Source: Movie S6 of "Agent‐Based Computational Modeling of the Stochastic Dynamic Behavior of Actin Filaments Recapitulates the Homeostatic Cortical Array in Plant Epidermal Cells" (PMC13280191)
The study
The authors build an agent-based computer model of single actin filaments in the cortex of plant epidermal cells, and compare it with live imaging of real cells.

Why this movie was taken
It is one of six short live-cell clips illustrating how single filaments behave in the cortical array. It shows epidermal cells of dark-grown Arabidopsis hypocotyls expressing GFP-fABD2, a reporter that labels actin filaments, imaged by variable-angle epifluorescence microscopy. No mutation or drug treatment is mentioned for this clip. Single grey-scale panel: brighter means more GFP-labelled actin. The array contains both single filaments and bundles, which the authors tell apart by fluorescence intensity, lifetime and dynamic behaviour. One frame per second, 13 frames, with the clock printed from 1 s to 13 s; playback 5 frames per second. Scale bar 2 µm.

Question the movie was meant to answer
How do individual actin filaments in the cell cortex change, if at all, from second to second?

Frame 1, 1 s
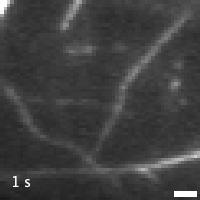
The outer cortex of a hypocotyl epidermal cell holds a sparse actin array just beneath the plasma membrane, and GFP-fABD2 shows it by binding along filament sides. From other work on these cells, filaments arise from Arp2/3 complex or formins, often on the sides or ends of existing filaments, and their barbed ends can grow at one to two micrometres per second from a large pool of profilin-bound actin. Most last under about half a minute, because proteins such as ADF/cofilin sever them along their length while capping protein limits regrowth. One-second sampling is therefore fast enough to test whether a filament grows, bends, breaks, bundles or stays still.

At this moment the array mixes dim and bright elements. A long filament, about 14 µm, crosses the cortex with a bend near its middle and fades toward a lower end close to a junction with other actin. A fainter, wavy filament reaches the same junction; both are probably single filaments. The brighter strand leading away from it is probably a bundle, where several filaments add their label. The bend may mean the long filament is tethered or pushed there, but one frame cannot show growth, polarity or which end is which.

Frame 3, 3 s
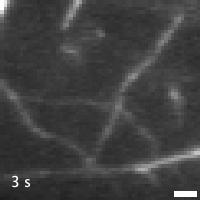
A new actin strand joins the array. By 2 s a faint filament links the long filament, just below its bend, to the bright bundle, and at 3 s it still spans about 5 µm. Its dimness suggests a single filament. Most of that length appeared within one second, faster than the usual one to two micrometres per second of barbed-end growth, so elongation alone is a poor explanation. More likely, part of a filament already assembled deeper in the cytoplasm swung into the thin illuminated layer. A side branch remains possible, but I see no tip advancing. By 3 s a faint transverse filament also reaches nearly the same site, so the two could be one filament crossing over.

On the other side of the long filament, a bright spot gains a faint tail about 2.5 µm long at 3 s, which may be the start of another filament or one tilting into view.

The long filament flexes, with its bend held roughly in place, consistent with a tether. Its upper end no longer reaches as far, by just under 1 µm, through either subunit loss or tilting out of view. The bundle barely changes, as expected if crosslinking stabilises it.

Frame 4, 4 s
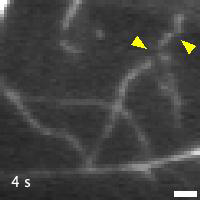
The long filament breaks along its length. It was continuous at 3 s, but a gap of about 1.5 µm now interrupts its upper half, and a second discontinuity closer to its upper end isolates a short piece about 1.5 µm long. The authors' arrowheads mark these two sites. Its outer tip has hardly moved, so loss of subunits from the ends cannot explain the gap. Severing is the best reading, probably by ADF/cofilin, which isn't labelled here. A segment tilting out of the illuminated layer remains possible, but the flanking pieces also change alignment: the lower one curves more and the outermost one turns to a new angle, as if mechanical continuity were lost.

The neighbouring spot and tail become a patchy strand, about 4 µm long, or nearer 6 µm if a spot beside the new gap is its tip. The authors' companion clip of this same patch marks this strand as a rapidly elongating filament. A tip advance of 3 to 4 µm in one second exceeds the 1.7 µm/s typical of these cells (PMC3426786), so entry into the illuminated layer probably adds to growth. The transverse filament brightens in line with the link below the bend, favouring one filament crossing over rather than a side branch.

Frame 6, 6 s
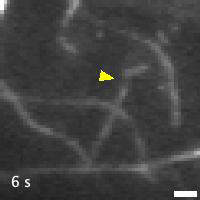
The long filament is being severed again, this time where it was most curved. At 5 s the surviving stretch still ran unbroken through a tighter bend; by 6 s the actin signal falls to less than half over about 1 µm at the arrowhead, between a piece about 2 µm long and the lower remnant. Some signal remains there, so the separation may not yet be complete. That piece's outer end, made by the first break, has hardly moved since 4 s, so it shows neither regrowth nor clear end shortening. Capping could explain this, as could a slow pointed end. Cofilin severs bent stretches of actin more efficiently in vitro (PMC10111394), so curvature may have helped here. The earlier outer pieces are shorter and dimmer, through disassembly or drifting out of the illuminated layer.

The neighbouring strand now forms a smooth arc about 10 µm long that passes through the gap left by the first break. Its lower end stays put while its faint upper end gains roughly 2 to 3 µm per second. The authors' companion clip treats this as rapid elongation and puts the tip still farther along, near the upper bright bundle, but the signal there is barely above background. Growth from the upper end fits, with entry into view probably adding to it. The transverse filament runs smoothly into the link, supporting one crossing filament.

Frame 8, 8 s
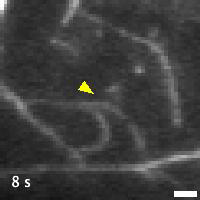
The long filament is cut a third time, and its lower remnant curls up. The remnant bends sharply below the crossing at 7 s, after the cut at the bend began, and by 8 s it forms a loop about 3 µm across, its upper part separated by about 1 µm from the fragment beyond (arrowhead near this site). Losing its upper attachment probably frees the remnant to move, with myosin or cytoplasmic flow pushing it, though neither is visible. Cutting at the former bend is now complete: a gap of nearly 2 µm separates that fragment from the outer piece, which has shrunk to a bright spot, perhaps by tilting end-on as well as losing subunits.

The wavy filament straightens, and the junction it shares with the remnant shifts by about 0.7 µm along the lower strand, having held still until 6 s. The timing suggests that the severed filament had been holding the junction under load. The neighbouring arc gains 2 to 4 µm in two seconds, depending on how its faint tip is judged, and that tip now approaches the end of the upper bright bundle, about 14 µm from the lower end, which stays put. The average fits barbed-end growth, although entry into view may contribute.

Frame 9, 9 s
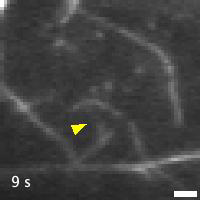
The curled remnant is cut a fourth time, through the upper part of its loop. At 8 s it ran from the junction up to the transverse filament; now a gap of roughly 1.5 µm (arrowhead beside it) leaves about 4 µm still rooted at the junction. That piece straightens within the second, as expected if the cut released stored bending, and again the break falls on a strongly curved stretch, which fits curvature-assisted severing without proving it.

The transverse filament breaks too. Its signal falls to background over about 1.5 µm near the middle, leaving a short arch on one side, which may include the loop's severed top, and a faint stub still attached to the wavy filament on the other. An internal gap with actin on both sides points to severing rather than shortening from an end, although local movement out of the illuminated layer remains possible. A general loss of focus is unlikely, because the wavy filament, arc and bundle are as bright as at 7 s.

The outer fragments persist only as spots. The neighbouring arc keeps its lower end in place while its faint upper stretch fills in, and the bundle persists.

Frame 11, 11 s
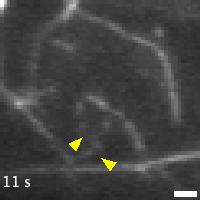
The last rooted piece of the long filament falls apart. At 10 s it still runs about 4 µm from the junction, but by 11 s it is reduced to dim spots and short segments, with the authors' arrowheads marking two break sites. Loss at so many points within one second fits severing along the length, probably by cofilin, better than shortening from one end, though some pieces may have left the illuminated layer.

The array also gains actin. A faint strand curves 4 to 5 µm away from the bundle near the arc's upper end by 10 s, then extends roughly 2 µm more. The first step is too fast for growth alone, so it probably moved partly into view; the second fits barbed-end elongation.

The transverse filament stays broken. Its middle is empty over about 3 µm, wider than at 9 s, while the arch runs continuously into the link, as expected if these two are one filament. On the far side of the gap, a spur on the wavy filament brightens and points about 20 degrees away from the old transverse line. It may be the severed stub, now free to swing, or else a branch or a crossing filament. The arc's lower end still stays put.

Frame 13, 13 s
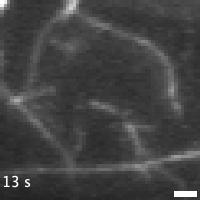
The array's turnover spreads as the long filament, about 14 µm at the start, is reduced to faint pieces within ten seconds. About 1.5 to 2 µm of faint actin lies near the junction at 13 s, so the root may not have been wholly lost at 11 s, and the outer fragments blur further. These dim remnants could be disassembling or drifting out of the illuminated layer.

The link to the bundle now kinks sharply. Its halves look offset at 12 s and are only faintly joined at 13 s, while a strand up to 2 µm long crosses at the kink. This may be an early severing event or deflection at a crossing; I can't tell which.

The newer curved strand brightens and reaches the wavy filament near its spur, about 1 µm farther, consistent with slow elongation or movement into focus. The arc's lower end, fixed until now, draws back slightly under 1 µm and kinks, suggesting subunit loss, bending or tilting. The wavy filament and bundle persist, so filaments in one cortical patch have very different fates.

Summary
The plant cell keeps its cortical actin in constant turnover, with filaments assembled or delivered to the cortex while others are severed and lost. Here GFP-fABD2 shows both sides within 13 s. A probable single filament, about 14 µm long at 1 s, breaks at two sites by 4 s, again between 6 and 8 s, and through its curled remnant by 9 s. By 11 to 13 s only faint pieces remain. A transverse filament also opens a gap at 9 s that never closes. The breaks lie along the filaments' lengths, so severing explains the loss better than shortening from the ends. Cofilin is the likely cause but is unlabelled. No fragment visibly regrows, which fits earlier work in which regrowth straight after severing is rare, suggesting strong capping (PMC3426786).

Meanwhile a neighbouring arc starts as a spot with a short tail at 3 s, is about 10 µm long by 6 s, and reaches toward the upper bright bundle, about 14 µm, by 8 s. Another curved strand appears by 10 s and joins the wavy filament by 13 s. The authors' companion clip of this same patch presents the arc as rapid elongation. The arc's average of about 2 µm per second is close to the usual 1.7 (PMC3426786); the faster steps probably include movement into the thin illuminated layer. The bundle and wavy filament persist, showing that turnover is selective.

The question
Individual filaments do change from second to second: they break, bend, curl, straighten and come into view, and at least one probably elongates. The movie answers this clearly for fragmentation and shape change. An intact filament at 1 s is broken at 4 s, looped and separated at 8 s, cut again at 9 s and almost gone at 13 s.

It answers only partly for growth. The arc lengthens from one end while the other stays fixed from 4 to 11 s, as elongation predicts, but new length may combine polymerisation with entry into focus. The movie cannot identify the proteins responsible or prove filament polarity. Nor can it give typical rates, since one filament in one chosen clip supplies most of the breaks.

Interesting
The wavy filament's junction with the lower strand holds still until 6 s, shifts by about 1.7 µm between 6 and 10 s, then stops. That is when the long filament, rooted at the same junction, is being cut, and the wavy filament straightens. The long filament may have held the junction under load until it was severed; myosin-driven sliding or changing overlap could also move it. I am confident of the timing, not the cause. Cutting single filaments with a laser, in wild-type and myosin mutant cells, would help.

The arc and the newer strand converge on the end of the upper bright bundle by 10 s. The bundle may splay into filaments, capture a growing tip or nucleate new filaments, or they may merely overlap. I have low confidence; imaging formin or Arp2/3 with actin in three dimensions would test it.

Later cuts of the long filament fall on curved stretches (6 to 9 s), but the first breaks affect a stretch that was nearly straight at 1 s, and the transverse filament breaks where it was nearly straight. Bending may therefore promote severing, as reported for cofilin in vitro (PMC10111394), without being required. I have moderate confidence in the pattern and low confidence in causation; compare break frequency with local curvature across many filaments, including cofilin-deficient cells.

